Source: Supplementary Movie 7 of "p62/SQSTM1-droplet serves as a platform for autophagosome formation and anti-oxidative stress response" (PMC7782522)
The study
The authors examine the properties of cytoplasmic structures containing the autophagy adaptor p62, how autophagy deals with them, and how they relate to Keap1, a p62-binding protein that is the adaptor of a ubiquitin ligase for the transcription factor Nrf2. They use cultured cells, mice and purified proteins.

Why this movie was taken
It follows Keap1 in living cells under normal culture conditions; a separate movie shows cells given KMN003, a compound that blocks Keap1-p62 binding. The cells are Huh-1, a human hepatocellular carcinoma line with high endogenous p62, expressing GFP-Keap1. There is one panel and one channel, shown in grey: brighter means more GFP-Keap1. The paper calls the bright objects GFP-Keap1-labelled structures. Imaging appears to be by laser-scanning confocal microscope. The printed clock runs from 0 min to 6 h 1 min over 362 frames, so about 1 min per frame. Scale bar 10 µm.

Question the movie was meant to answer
What do GFP-Keap1-labelled structures look like, and how do they behave over several hours in untreated cells?

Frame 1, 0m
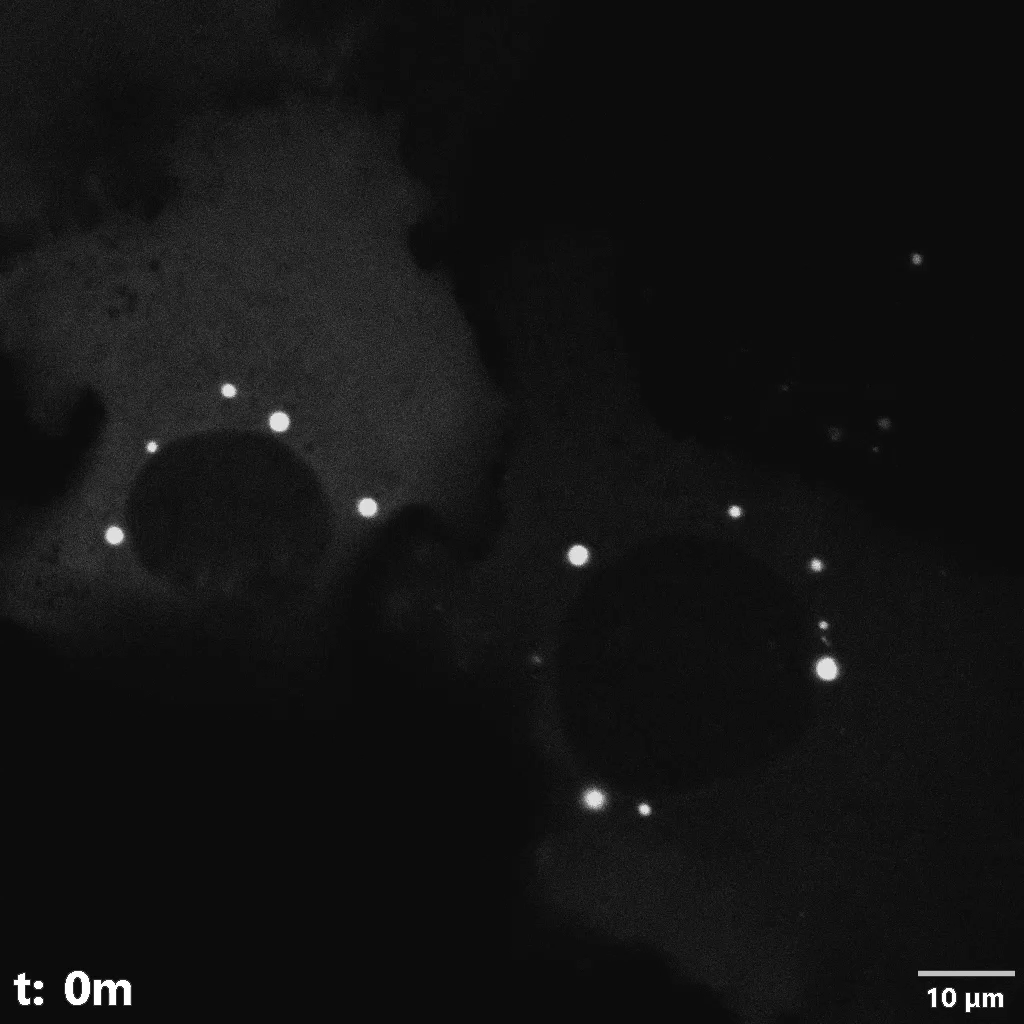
These hepatocellular carcinoma cells hold Keap1 in two pools: one dispersed through the cytosol, and one concentrated in compact round bodies. From other work, dispersed Keap1 links Nrf2 to a Cul3 ubiquitin ligase and so keeps Nrf2 scarce. p62 oligomerises through its PB1 domain, condenses with ubiquitin chains, and binds Keap1 through a motif resembling Nrf2's, so Keap1 held by p62 can leave Nrf2 free to switch on antioxidant genes. p62 also binds LC3, which makes its bodies targets for autophagy. Here only GFP-Keap1 is visible; p62 in the bodies is inferred from the abundance of p62 in this line. The movie asks whether, without treatment, the bodies persist, move, merge, exchange material or disappear.

At the start, two cells each carry several bodies, from under 1 to about 2 µm across, mostly close around the nucleus, which largely excludes Keap1. Their smooth, circular outlines fit a liquid-like condensate rounded by surface tension, but shape alone cannot exclude a gel or solid. The left cell has much more cytosolic Keap1, yet its dimmer neighbour has bodies just as large, so body size does not simply follow the dispersed Keap1 level; p62 supply or body age probably matters too. A third, scarcely labelled cell shows only faint dots.

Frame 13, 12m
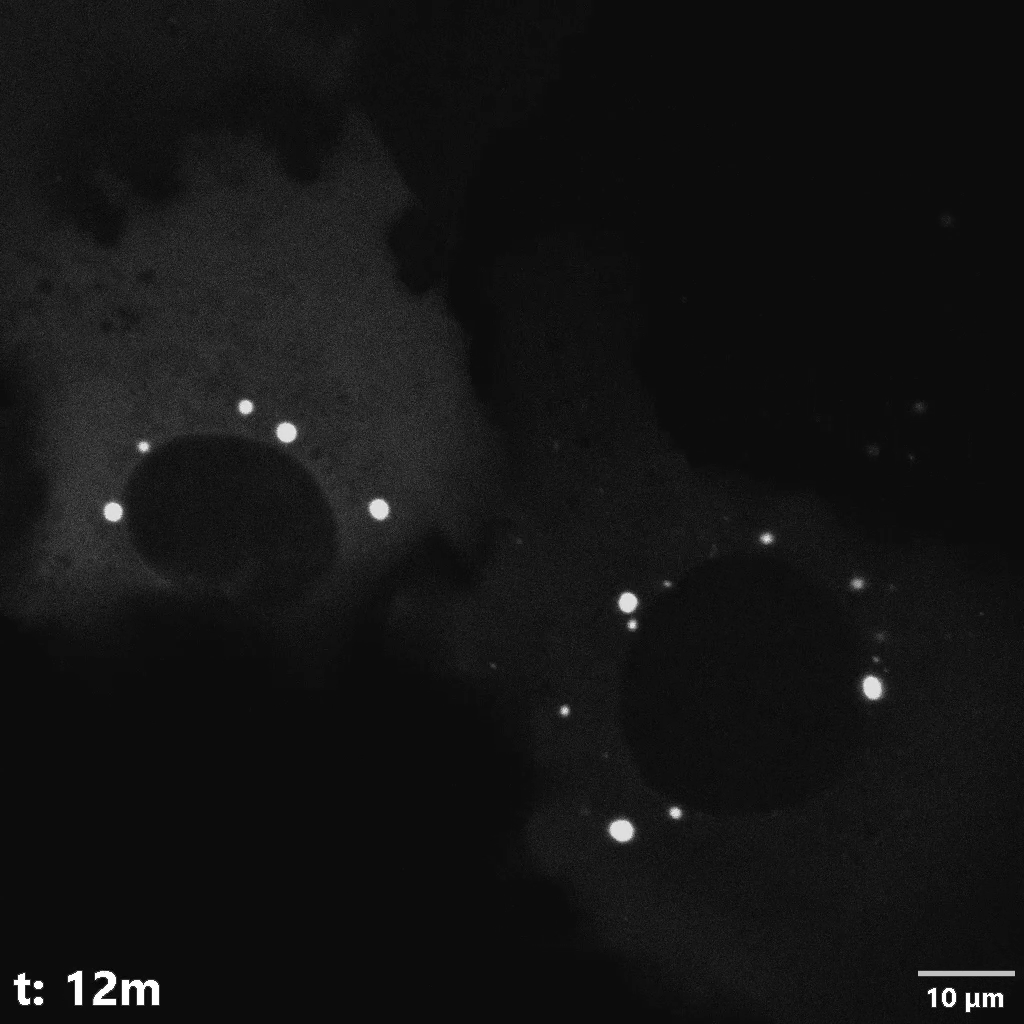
The bodies persist through these 12 minutes, while the dimmer cell moves its nucleus about 6 µm away from its neighbour. Its large bodies travel the same way, though not by identical amounts, so they are probably carried with the perinuclear cytoplasm; the neighbour's nucleus barely shifts, arguing against simple stage drift.

Beside one large body in this cell, a small projection appears at 4 min, and by 8 min two separate small bodies flank it. They change position but have not visibly fused with it by 12 min. They could have budded from the large body or drifted in from another focal plane; its size shows no clear loss. Brief elongation of this body at 6 min, and of others by 12 min, hints at deformability but does not prove liquidity.

A small body near the lower large one fades, then brightens again, more likely moving through focus than dissolving. In the Keap1-rich cell all five bodies remain, so there is no sign of autophagic clearance yet.

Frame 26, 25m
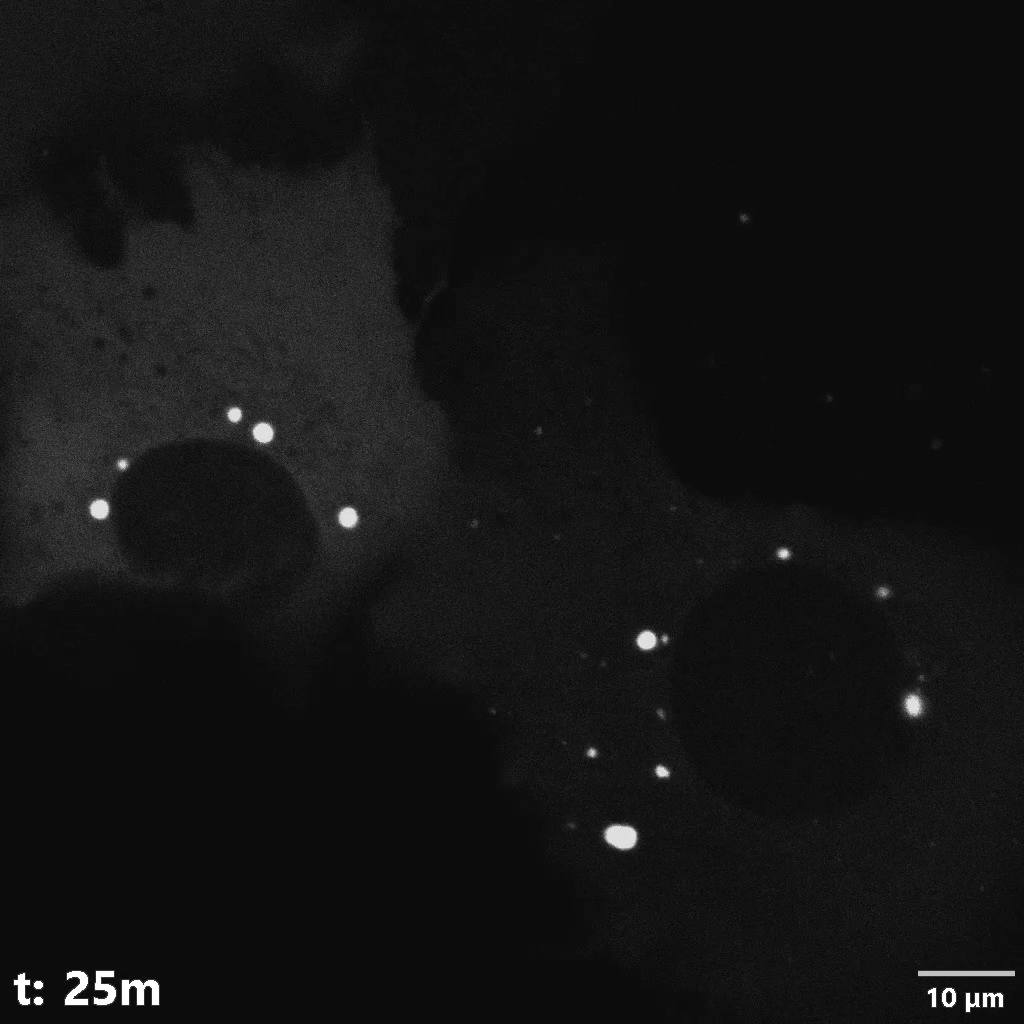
The lower large body in the dimmer cell enlarges and becomes two-lobed. It is already slightly elongated by 18 min, clearly two-lobed from 20 min, and about 3.5 by 2.5 µm at 25 min, and its visible area grows by more than 40% over this interval. This may be two bodies meeting and fusing. However, no partner of matching size is seen approaching in this plane, so a partner would have to come from above or below; the steady growth also fits a body rising into focus, and overlap is possible. Stretching of one body cannot easily explain the extra area. If it is fusion, a liquid should round up; a lasting two-lobed shape would suggest slow relaxation or contact without mixing.

The small body next to the upper large one apparently moves away, to several micrometres, and dims, while another small body appears alongside by 23 min. Proximity therefore need not lead to fusion.

The two nuclei move apart, but the two-lobed body stays almost in place as its nucleus leaves, so not all bodies are carried with it. In the Keap1-rich cell, all five bodies persist; two draw closer without touching.

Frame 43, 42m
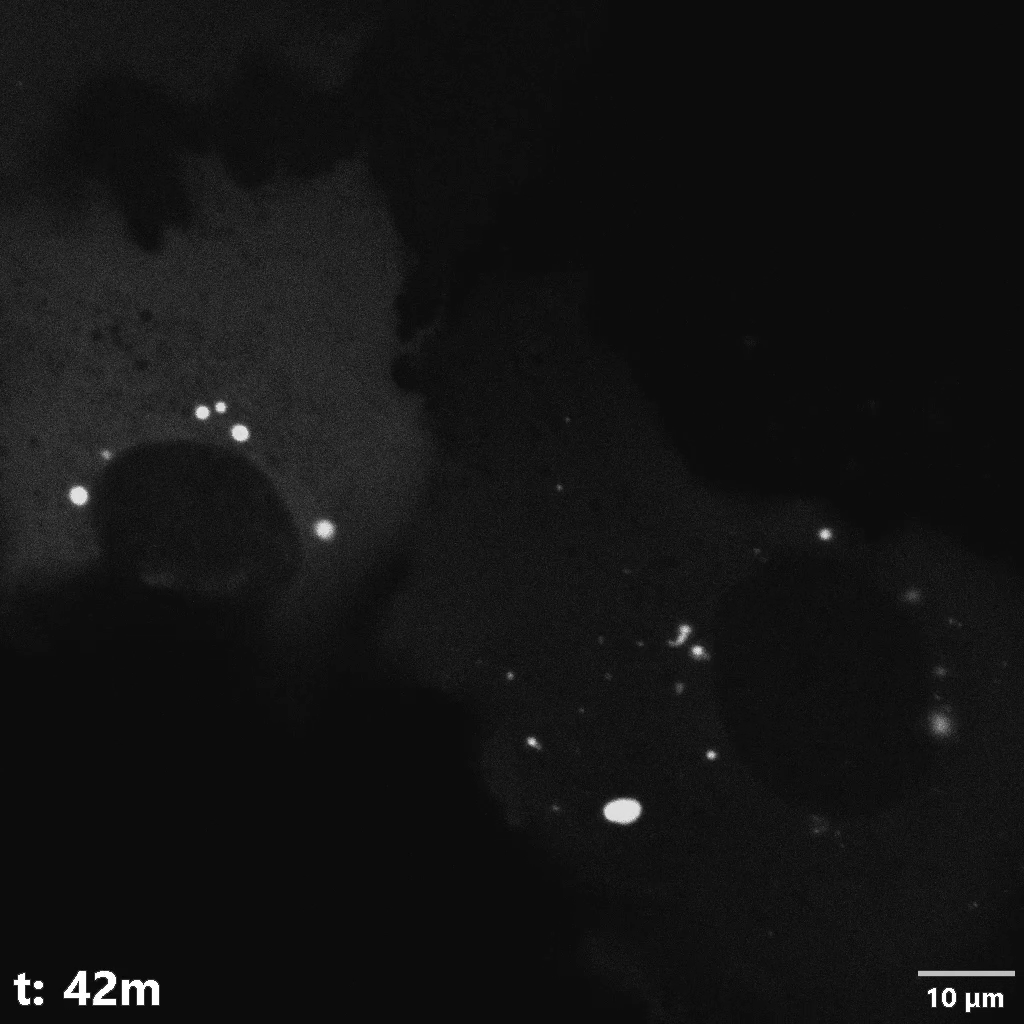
The bodies now behave as deformable droplets that can divide. In the dimmer cell, the upper large body is round at 28 min and drawn into irregular, elongated pieces at 31 min; by 34 min two smaller round bodies lie in its place. Rounding within about 3 min favours a liquid-like interior over a rigid solid. Surface tension resists such stretching, so an outside force probably pulls it apart, perhaps cytoskeletal motors, cytoplasmic shear or attached membranes, none of them visible here. By 42 min one daughter is stretched again. In the Keap1-rich cell, a perinuclear body grows a projection at 36 min, and a separate small body lies beside it by 39 min. This makes budding more likely for the satellites seen earlier.

The lower body loses its two lobes and becomes a smooth ellipse about 4 µm long. That fits coalescence, but it has not rounded up, so slow relaxation or continued stretching may hold it. The body on the far side of the nucleus blurs and dims, probably leaving focus; clearance is not shown.

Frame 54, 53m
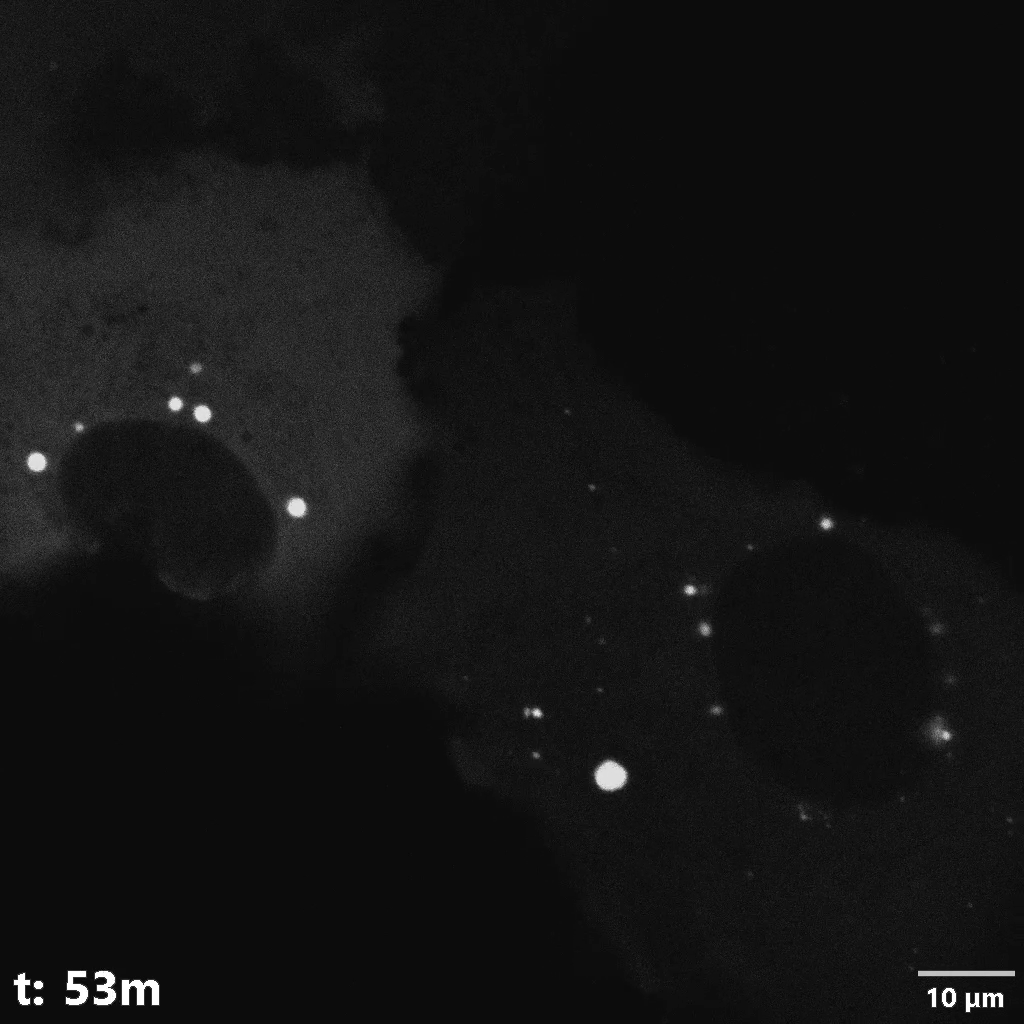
The largest body in the dimmer cell finishes relaxing, strengthening the case for a liquid-like condensate that can coalesce. It shortens from about 4 µm long by 46 min, carries a bulge again at 51 min, and is round and over 3 µm wide at 53 min. The full course from two lobes takes about half an hour. This could reflect viscous material or repeated deformation. The brief bulge could be a small droplet merging or a local tug; no incoming partner can be followed clearly.

Nearby, the stretched daughter of the upper body splits into two by 44 min. Three bodies then lie in a row beside the nucleus, but only two are clear by 53 min, so one has probably rejoined another or left focus. Fission and fusion may thus both shape droplet size.

In the Keap1-rich cell, the small satellite drifts several micrometres away and dims, while the large bodies persist and move with the nucleus. The blurred body beyond the other nucleus also persists, so clearance is still not seen.

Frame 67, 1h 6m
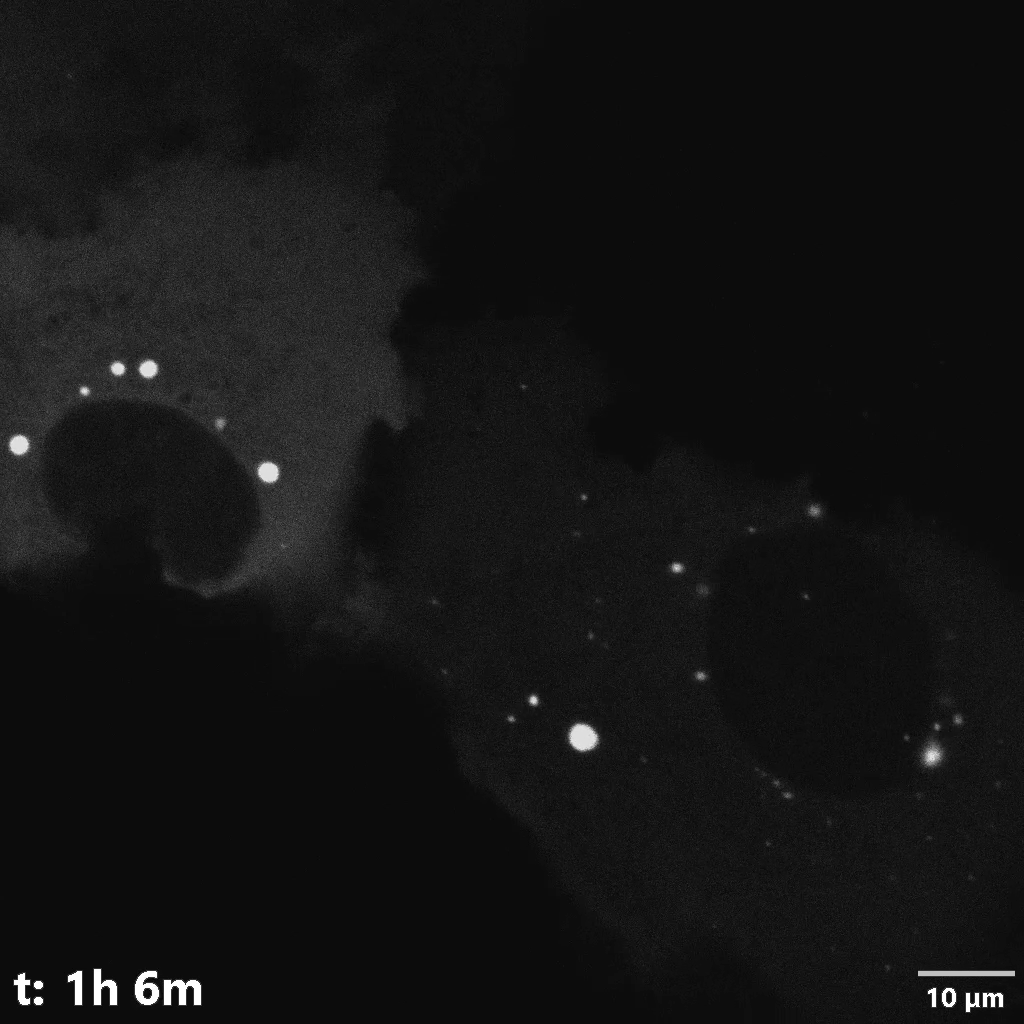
Small bodies in the dimmer cell meet again, but fusion is not established. A compact body near the largest one is brushed by a much fainter neighbour at 53 min, the two overlap at 55 min, and only one round body is seen from 56 min through 1 h 6 min. The survivor, about 0.9 µm wide, does not measurably grow. The faint partner could have been absorbed, since so little material would hardly change its size, or it could have slipped out of focus. A third small body nearby shifts around them and stays apart.

The largest body turns irregular at 57 min, then recovers a nearly round outline, narrowing from about 3.2 to 2.9 µm, so local forces still deform it and surface tension restores it. It travels about 5 µm while its nucleus moves much less, probably carried by cytoplasmic flow or cytoskeletal transport. The diffuse body beyond that nucleus becomes compact and brighter, through refocusing or regathering, arguing against its clearance.

In the Keap1-rich cell, all four large bodies persist. Two slide along the nucleus side by side, about 3 µm apart, without fusing, so shared transport alone does not force contact.

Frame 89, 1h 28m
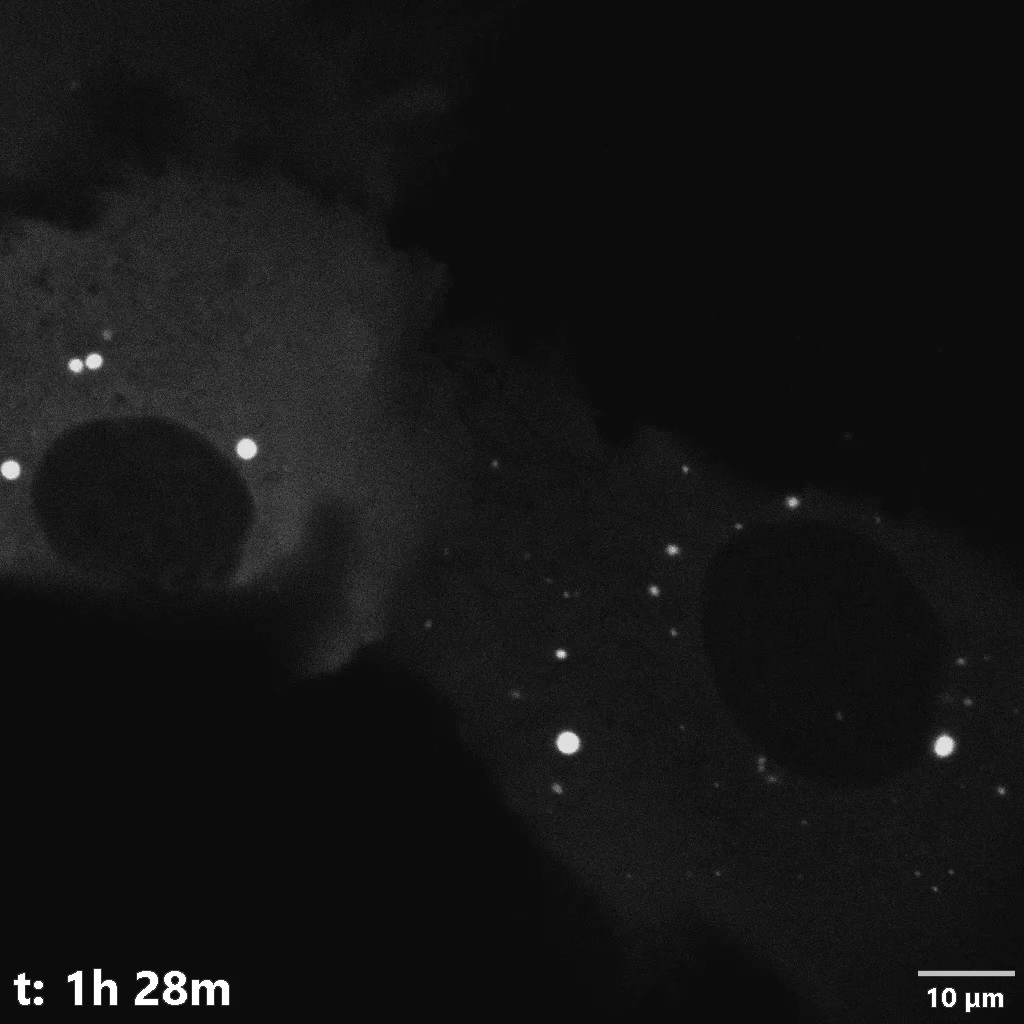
The largest body in the dimmer cell loses size, partly by shedding material. It first narrows gradually from about 2.9 to 2.7 µm by 1 h 14 min with nothing visibly leaving it. It then grows a bulge at 1 h 16 min, is bent and drawn out at 1 h 17 min with small bodies against it, and is round again by 1 h 20 min at about 2.4 µm, with a separate small body beside it. If spherical, it has lost about a third of its volume in this break-up. The visible satellites hold too little to account for that, and the earlier narrowing suggests that it is also drifting in depth or being cut off-centre; other fragments may lie out of plane. The body beyond this nucleus is now compact and round.

In the Keap1-rich cell, two bodies close from about 3 to 2 µm between centres and nearly touch, yet remain separate; fusion probably requires true contact. Another stretches briefly at 1 h 10 min and rounds up. A small perinuclear body elongates at 1 h 21 min, then fades from view, through defocus, splitting or possibly clearance. This cell's nucleus loses its deep indentation and its margin spreads toward the neighbour, so whole-cell reshaping may help move the bodies.

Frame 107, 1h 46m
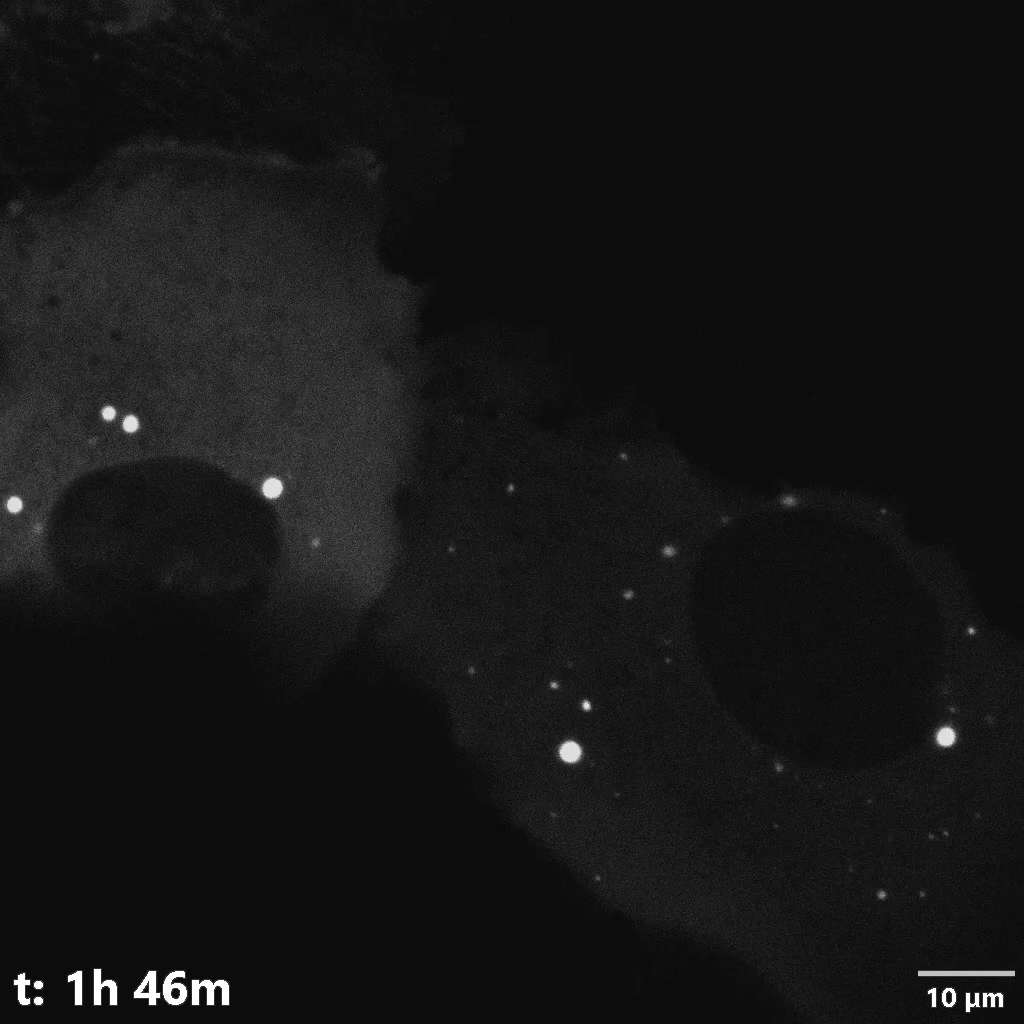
Contact between bodies does not guarantee fusion. In the Keap1-rich cell, the close pair separates to about 2.7 µm between centres at 1 h 31 min, comes into apparent contact at about 1.5 µm by 1 h 37 min, and stays close until 1 h 43 min. It then parts to about 2.4 µm, with both bodies intact. A slight height difference could have prevented true contact; otherwise a surface layer, such as membrane or bound protein, or slow-merging material might have stopped mixing.

On the other side of this cell's nucleus, one body of about 2 µm gives way to two by 1 h 34 min. A faint small body then crosses the nuclear outline, so it probably lies above or below the nucleus. The body left behind is about 1.6 µm wide, consistent with fission, though the field edge hides part of the event.

The nucleus and bodies of this cell shift together by about 4 µm while its neighbour's nucleus moves little, so cell movement carries them. The neighbour's largest body remains round, near 2.3 µm, with no further shedding evident.

